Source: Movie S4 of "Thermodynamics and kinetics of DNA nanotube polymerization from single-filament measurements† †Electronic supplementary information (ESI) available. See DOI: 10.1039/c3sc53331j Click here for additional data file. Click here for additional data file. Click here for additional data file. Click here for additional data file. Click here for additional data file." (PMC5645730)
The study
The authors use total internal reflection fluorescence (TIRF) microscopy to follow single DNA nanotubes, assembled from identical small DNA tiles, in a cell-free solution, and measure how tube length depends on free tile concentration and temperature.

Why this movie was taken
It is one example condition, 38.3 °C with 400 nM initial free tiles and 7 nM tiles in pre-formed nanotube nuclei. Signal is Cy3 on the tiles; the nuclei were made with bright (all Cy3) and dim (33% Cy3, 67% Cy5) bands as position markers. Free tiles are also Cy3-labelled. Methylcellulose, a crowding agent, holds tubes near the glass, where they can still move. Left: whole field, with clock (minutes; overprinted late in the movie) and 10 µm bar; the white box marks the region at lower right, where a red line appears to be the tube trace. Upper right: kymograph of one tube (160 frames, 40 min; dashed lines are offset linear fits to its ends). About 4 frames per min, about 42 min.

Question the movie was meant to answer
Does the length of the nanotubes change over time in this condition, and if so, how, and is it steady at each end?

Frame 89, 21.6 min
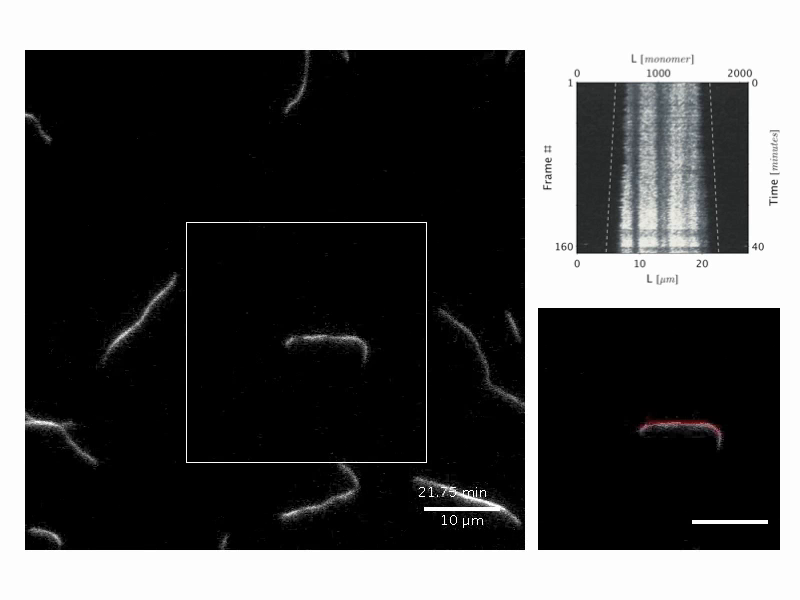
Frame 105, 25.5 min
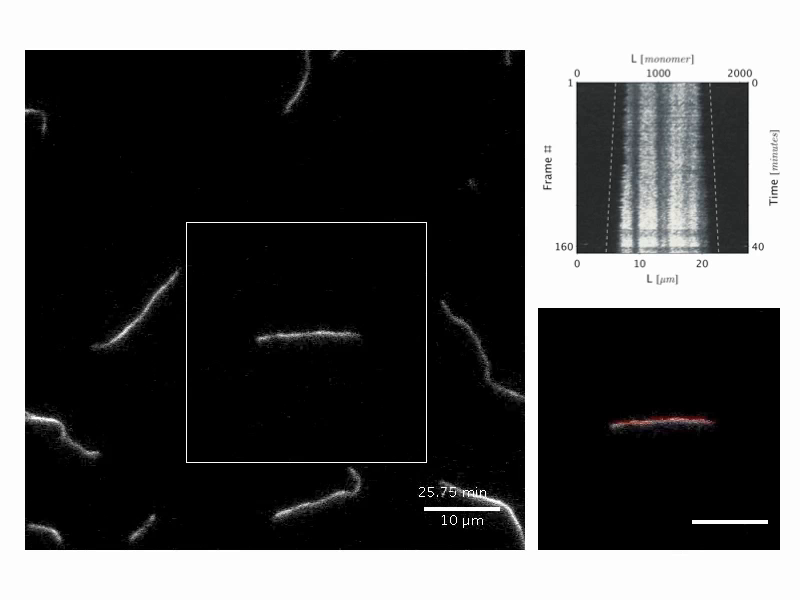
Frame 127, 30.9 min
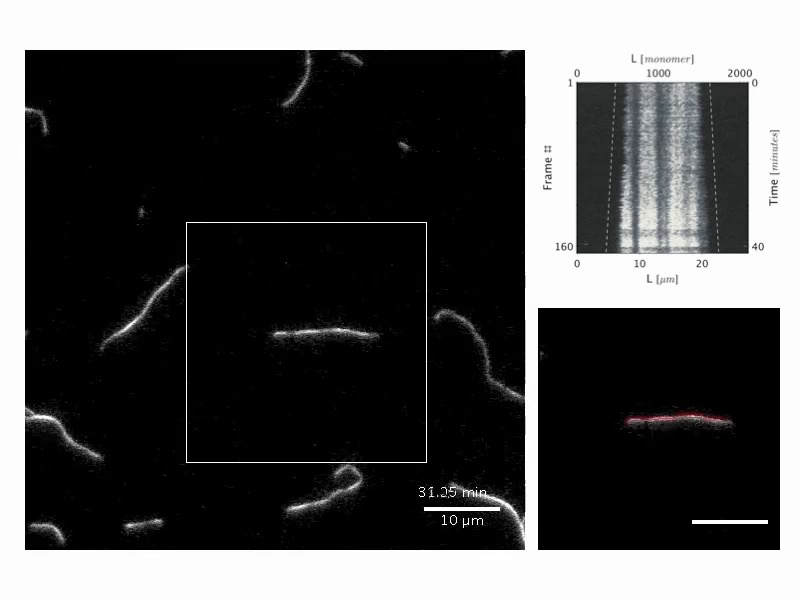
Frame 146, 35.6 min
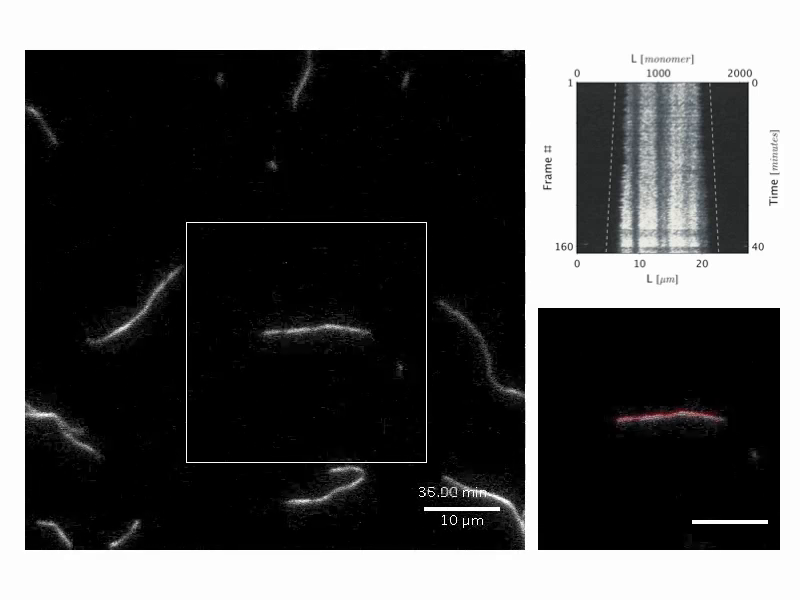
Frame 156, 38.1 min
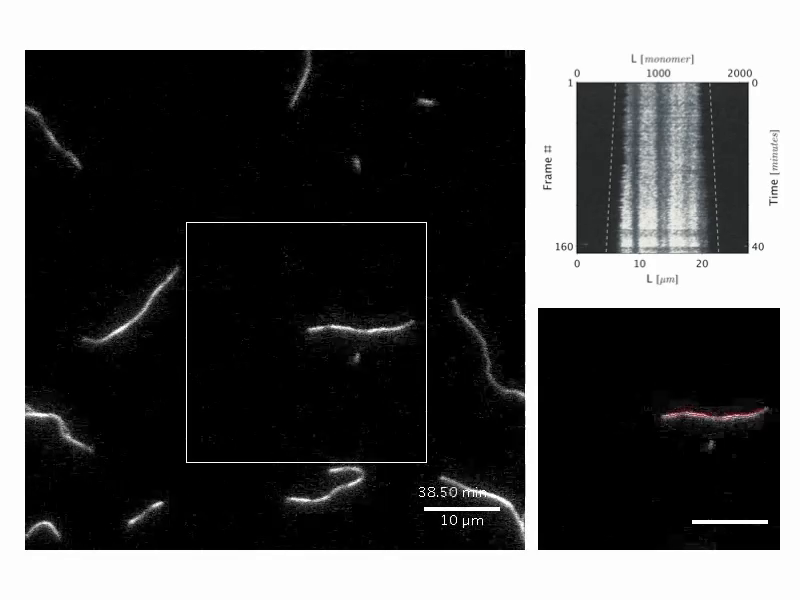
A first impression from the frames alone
Two nanotubes probably join end to end and stay joined. Seen: a small gap separates the two tips at about 17.2 min. By about 17.9 min they form one continuous contour, which stays continuous to 41.5 min through sliding and bending of the free tip. No doubled bright stretch marks an overlap. Known: sticky ends at the rims of DNA-tile tubes can pair, so tubes can join. Inference: the tubes annealed, changing length in a jump that a model of tile joining and leaving at ends does not count.

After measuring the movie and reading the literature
Two DNA tubes join tip to tip
In one event, two separate DNA nanotubes met tip to tip at about 17.5 minutes and stayed connected for the remaining 24 minutes with no measurable overlap, most likely by joining end to end, a side reaction the authors already knew of and excluded from their rate data.

This report rests on one event in one movie. The decisive tests of a molecular bond, two-colour labelling and capped sticky ends, cannot be run on it.

DNA-tile nanotubes carry complementary sticky ends, so whole tubes can join at their tips as well as add tiles. In Movie S4 a dim tube right of the box and a brighter tube from the field edge approach each other. Their tips are separate up to frame 72 and form one line in frame 73, about 17.5 min. Connection then holds in 98 of 98 frames, to 41.5 min; before contact it is absent or very weak in 19 of 19.

Methylcellulose also pushes tubes together sideways. In Movie S1 this gives a bright, sliding overlap. Here, after correcting for rising contrast, signal at the bend matches the dim tube alone (0.46) and in 0 of 81 frames comes near the sum of both tubes (1.08). A fit gives zero overlap in 74 of 77 frames; artificial overlaps of 0.5 µm or more were recovered within 2 px, but 0.26 µm was partly missed. A very short overlap therefore remains possible.

The free tip retracts once, in frames 81-87. Sliding as one piece fits better than growing overlap in 7 of 7 frames. This evidence is imperfect: with one template two frames prefer 2-3 px of overlap, signal near the junction rises somewhat, total signal is below both predictions in most frames, and an earlier registration gave a discordant shift. The contour moved relative to the bend, so the bend is probably not a hinge at the joint, but it also moves late in the movie and its cause is unknown.

End-to-end joining is the best explanation, about 80%. Contact, persistence and lack of resolvable overlap are seen; sticky-end pairing is inferred.

The process is not new. The authors used it to make banded nuclei and excluded joined tubes from their rates; their supplement invokes it for asymmetric growth. Their Movie S4 stills even show the tubes separate at 10.75 min and connected at 21.75 min, without comment. Fig. 4 traces only the central tubes. One modest point remains: 400 nM at 38.3 °C lies outside the region that Fig. 5 shades for nucleation and joining. A single event at the field edge does not affect the published rates. Later papers also report or infer joining. No equivalent was seen in sampled frames of the 3 other movies, which test it poorly.

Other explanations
1. Short side-to-side overlap driven by methylcellulose, about 14%. For: side-to-side joining is shown in S1, a tube crosses another in S4 at frames 80-83, and an overlap of 2-3 px would be near the detection limit. Against: S1 pairs keep a bright overlap and slide past each other; here overlap is 0 px in 74 of 77 frames and joint sliding fits better in 7 of 7.
2. Tip contact without a bond, about 5%. For: the tube moves little, so independent sliding was tested in only one episode. Against: connection in 98 of 98 frames and that episode.
3. Display or compression artefact, below 1%. Against: the state before and after lasts many frames; frame differences are smooth across 70-75.
4. The bend as a hinge at the junction. Less likely: in the slide the contour moved about 6-13 px relative to the bend, whose tracked position stayed within about 8 px. But it sits several px away in frames 154, 166 and 169, so it is not strictly fixed. What holds it is unknown.

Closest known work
Nearest: PMC5645730 (source, passages opened): names spontaneous end-to-end joining and excludes such tubes; its supplement stills show the before and after of this event without comment. Left as new: only the identification and measurement of this one instance.
PMC7695852 (passages opened): nucleation, growth and joining at high monomer concentration; long dispersed tubes attributed to end-to-end joining. No single filmed event in the passages read.
PMC12120994 (passages opened): end-joining inferred from length distributions.
PMC8196065 (passages opened): tubes in droplets appear to elongate and join.
Ekani-Nkodo et al. 2004, 'Joining and scission in the self-assembly of nanotubes from DNA tiles': seen only as a reference, not opened.

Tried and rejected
First segmentations of the boxed and left tubes caught the box outline and were redone. Separate left and right template shifts gave an outlying -4.5 px in frames 79-84, so the slide was retested with explicit models and synthetic overlaps. The kink-aligned plot in a check came out blank; printed numbers were used. Persistence was first judged in sampled frames, then measured in all 98. Before contact the dim tube lengthened from about 72 to 96 px over frames 24-72, more than the boxed tube; it is dim, contrast changes and part leaves the field, so no growth-rate claim is made. Object counts were too noisy to find other joining events.

